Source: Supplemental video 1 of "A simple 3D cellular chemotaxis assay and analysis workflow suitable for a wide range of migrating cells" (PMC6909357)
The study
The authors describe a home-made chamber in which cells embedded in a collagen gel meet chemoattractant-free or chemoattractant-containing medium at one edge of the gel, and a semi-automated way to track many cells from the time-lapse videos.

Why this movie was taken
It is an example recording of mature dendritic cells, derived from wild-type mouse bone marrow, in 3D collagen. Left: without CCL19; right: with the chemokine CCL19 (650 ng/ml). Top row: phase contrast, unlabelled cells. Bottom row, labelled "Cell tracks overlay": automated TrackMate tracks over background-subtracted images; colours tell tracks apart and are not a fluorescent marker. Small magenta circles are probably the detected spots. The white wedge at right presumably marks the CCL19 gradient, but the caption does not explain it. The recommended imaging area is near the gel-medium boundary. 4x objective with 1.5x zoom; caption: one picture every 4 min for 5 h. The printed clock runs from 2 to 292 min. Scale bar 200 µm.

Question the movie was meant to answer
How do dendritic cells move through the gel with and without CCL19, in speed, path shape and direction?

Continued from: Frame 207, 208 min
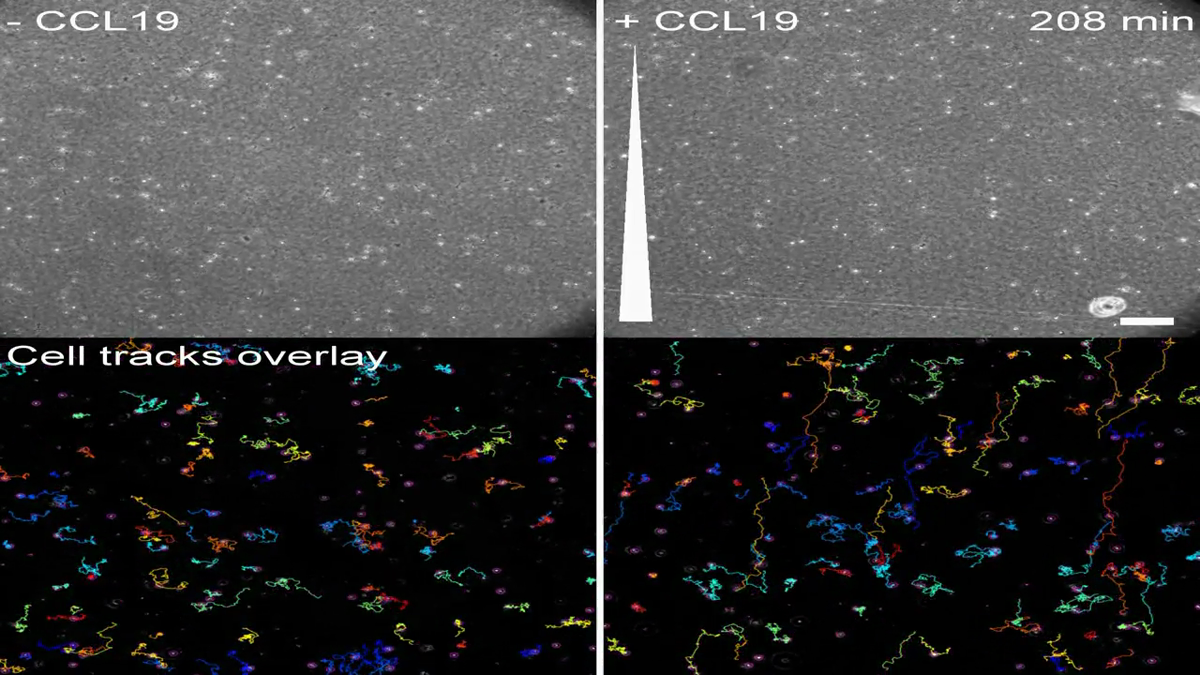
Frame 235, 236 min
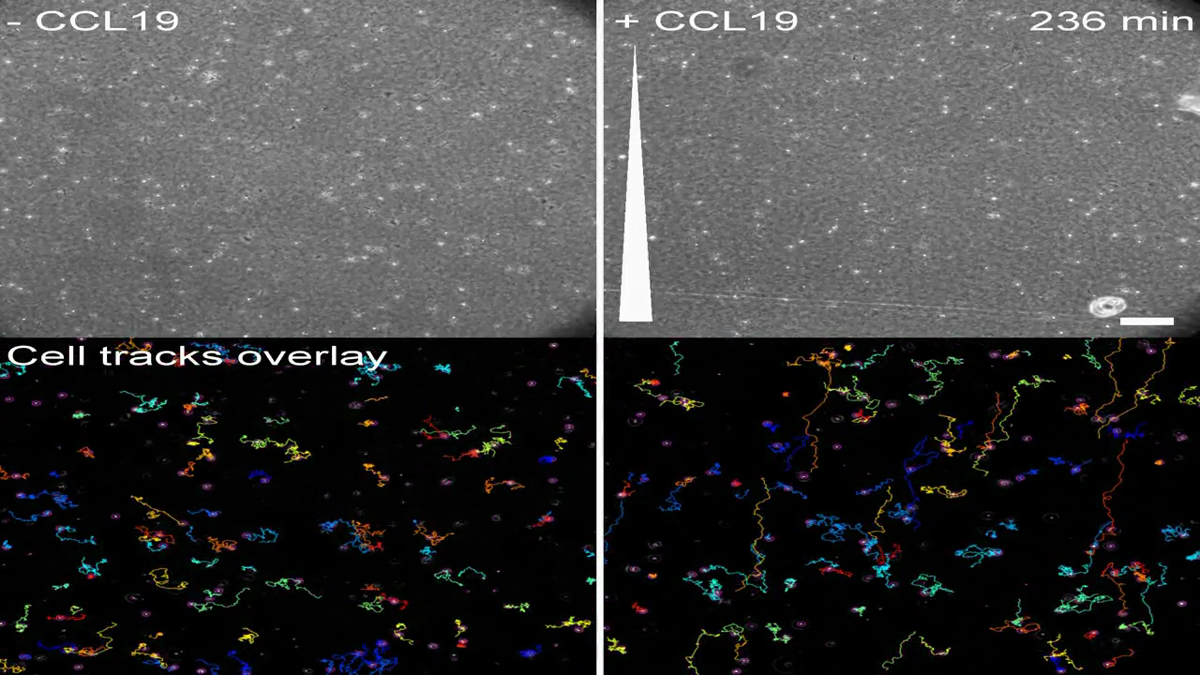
The dendritic cell I have been following in the CCL19 gel advances again and then slows. It gains some 85 µm toward the wedge's broad end, most of it by about 220 min, and then creeps to where its path meets another. It has now run, paused, resumed and slowed, so its progress is saltatory, as expected of a cell whose nucleus must pass pores of unequal width.

Other CCL19 cells are running at the same time. Nearer the narrow end, two cells descend neighbouring long paths that converge, gaining roughly 105–120 µm each, and a third, away from any drawn path, covers about 160 µm, near 6 µm/min. Convergence could mean that they share a channel or fibre track as well as a cue.

The average gain is about 23 µm with CCL19 and 3 µm without it, and 53 of the 65 CCL19 cells that move more than 20 µm go toward the broad end. The bias is therefore still strong almost four hours into the recording, although many cells still shift only locally.

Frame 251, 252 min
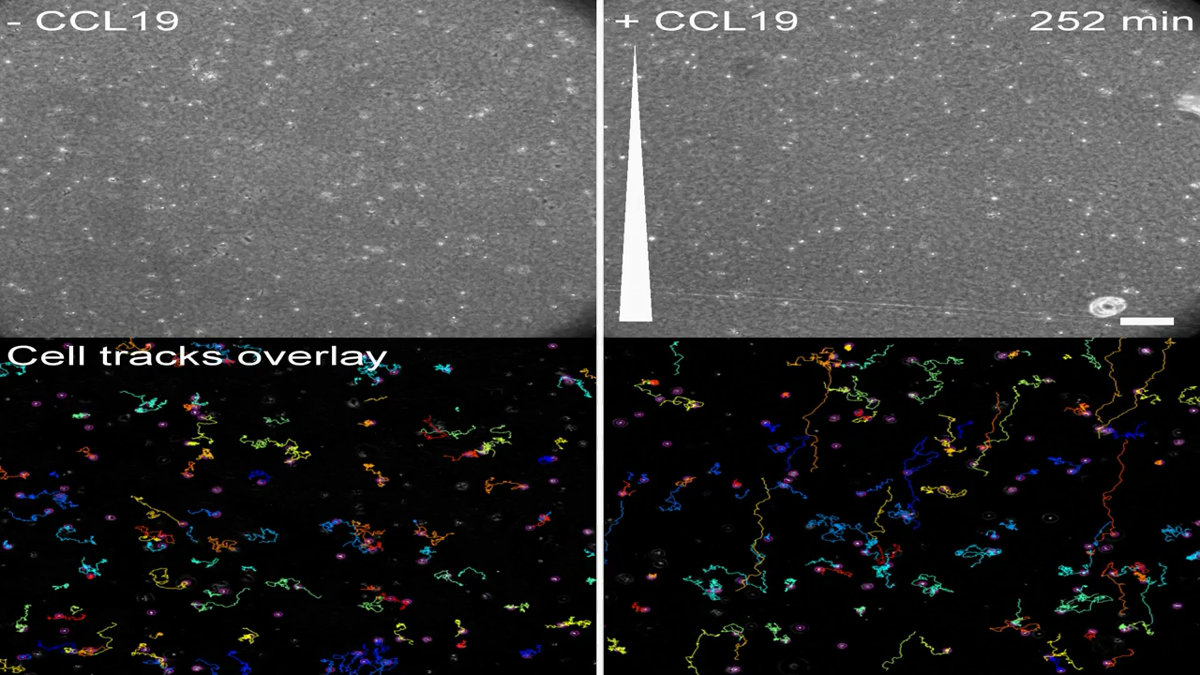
The dendritic cells with CCL19 still drift toward the wedge's broad end, but more weakly. Over these 16 min their average gain is about 8 µm, near 0.5 µm/min compared with about 0.8 µm/min before, against 3 µm without CCL19. The cell I have been following gains only about 30 µm and comes to rest at a bend in its path. One cell still runs at about 6 µm/min, and one of those on the converging paths continues at about 5 µm/min, so guidance has not been lost everywhere.

Several causes could weaken the average. CCL19 may be flattening its own gradient as it diffuses, the best responders may have left the view at the broad end, or CCR7 may be desensitising. From other work, CCL19 drives CCR7 phosphorylation and internalisation more strongly than CCL21 does (PMC5145889). Continued fast runs argue against desensitisation of all cells, but not of some. The followed cell's stop could also be another tight pore, since it has paused and resumed before.

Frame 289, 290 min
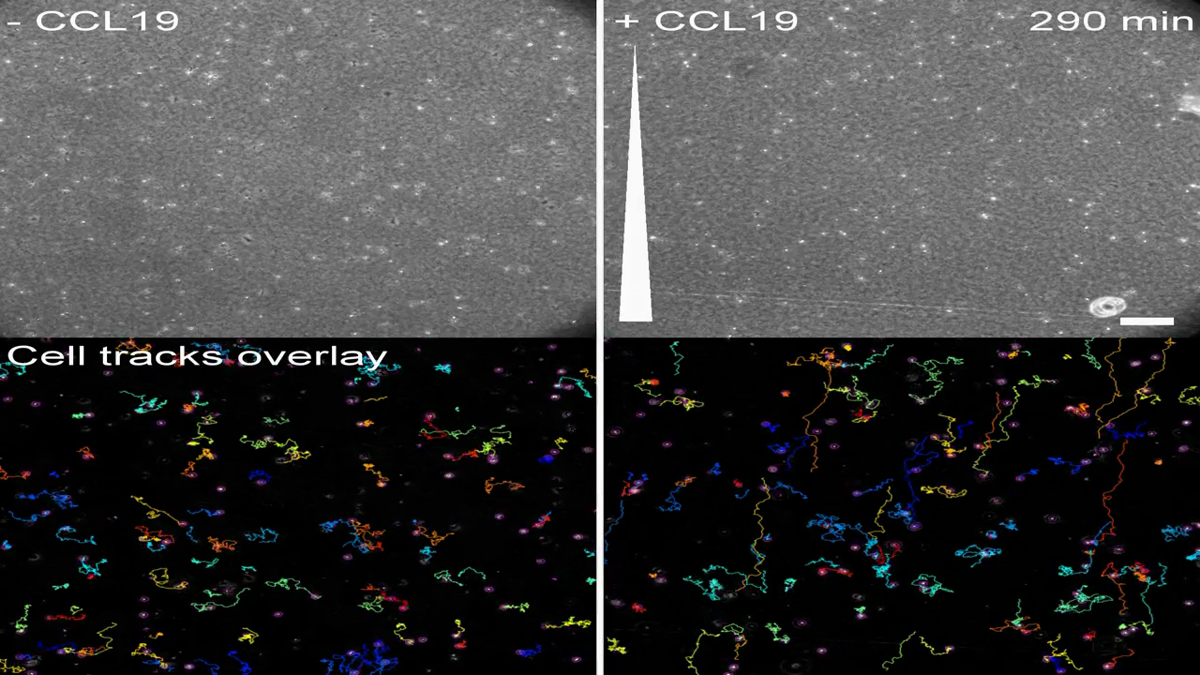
The dendritic cells end the recording with a weaker bias. With CCL19 the average gain over these 38 min is about 13 µm, against 5 µm without, a gap no longer clear beyond cell-to-cell scatter. Yet three CCL19 cells still run about 160 µm toward the wedge's broad end. The cell I followed turns sideways along the hooked end of its path, moves some 50 µm, and merges with another detected cell by about 286 min. Another crawls to the broad-end tip of its long path, gaining some 80 µm and turning sideways on the way.

Across the movie, CCL19 cells advance about 0.7 µm/min on average, and cells without it about 0.1 µm/min. Of those I could follow for an hour or more, 71 of 211 gain over 100 µm toward the broad end and one goes as far the other way; without CCL19, 11 and 5 of 248 do. Steps over 10 min are also longer, about 1.8 versus 1.2 µm/min, mostly along the wedge. CCR7 signalling probably orients and stabilises fronts, with at most a modest rise in general motility.

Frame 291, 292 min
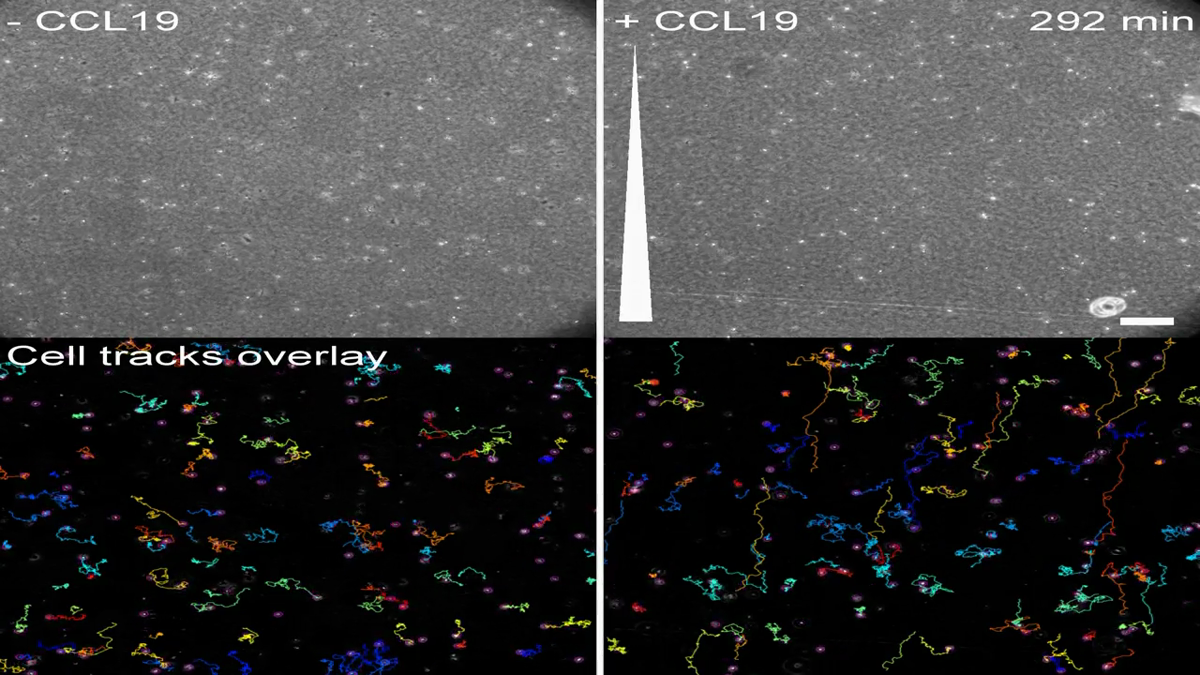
The dendritic cells do nothing new that I can resolve in these last 2 min. Even at the 7–8 µm/min of the fastest stretch I followed, a cell would gain only about 15 µm, little more than a cell body, so this stillness does not show that motility or guidance has stopped in either gel.

What changes is mainly detection. In the CCL19 gel, the body at the broad-end tip of the long path loses its circle while remaining faintly visible in place, so it has not left. A body near the followed cell's path crossing does the same, and a cluster higher up gains circles.

The overall reading stands. Without CCL19 the cells mostly meander. With it they drift as a population toward the wedge's broad end, carried mainly by cells that run persistently in turn while others search locally, probably through CCR7-biased front stability.

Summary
Mature dendritic cells crawl through collagen. From other work, actin polymerisation pushes the front, myosin II helps squeeze the nucleus and rear through pores, and CCR7 sensing of CCL19 can bias where the front forms. At 2 min cells are scattered evenly in both gels, and the fixed overlay already shows paths that summarise the recording. With CCL19, the cells I could follow then drift toward the wedge's broad end, weakly at first (about 0.4 µm/min to 26 min) and at roughly 0.7–1 µm/min from 26 to 236 min. The drift weakens by 252–290 min. Without CCL19 it stays near 0.1 µm/min. The drift comes mainly from cells that run at about 4–8 µm/min while others stay local. One cell set off down the longest path at about 114 min, covered about 200 µm between 132 and 158 min, paused at about 170–184 min, resumed, and slowed after 220 min before turning sideways. CCL19 probably orients and stabilises fronts in cells that respond at different times.

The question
The movie answers this well for one gel of each kind. Direction is clearest: of cells followed for an hour or more, 71 of 211 with CCL19 gained over 100 µm toward the broad end and one went as far the other way; without CCL19, 11 and 5 of 248 did. Path shape differs too: net distance was about half of the path length with CCL19 and a third without. Displacement over 10 min was larger with CCL19, about 1.8 versus 1.2 µm/min, mostly through movement along the wedge; sideways steps rose only by about a quarter, so a true rise in motility is modest at most. These rates follow the printed clock (2 min per picture; the caption says 4) and allow for the frame's sideways stretch. Bodies that never move are under-represented, and the broad end is only presumed to mean more CCL19. Replicate gels and a uniform-CCL19 control are needed.

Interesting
1. Uneven, staggered response. Some CCL19 cells run from the first hour, while others search locally for two to three hours and then run. Non-runners are therefore not all unable to respond. I am confident of the pattern, not its cause, which could be CCR7 level, maturation or pores. Test: track cells live-labelled for surface CCR7, with CCR7-deficient controls.

2. Rise and fall of the bias. The drift builds over about the first two hours and wanes after about four. The rise fits a forming gradient; labelled CCL19 in another collagen chamber took about two to three hours to settle (PMC9234131). The decline could be a flattening gradient, responders leaving the view, or CCR7 desensitisation. Confidence is moderate. Test: image labelled CCL19 while tracking, and renew the source late.

3. Run, pause, resume. The followed cell paused beside a loop in its path and then continued in the same direction, which fits a tight pore better than a lost cue. Confidence is low to moderate: one cell. Test: image nucleus and F-actin at higher magnification and vary collagen density.

4. Shared axis, possibly shared routes. Several CCL19 paths run nearly parallel and two converge. Guidance explains the common direction; aligned fibres or channels left by earlier cells could add to it. Confidence is high for direction, low for shared routes. Test: image collagen by reflection or second harmonic microscopy, and reverse the gradient.

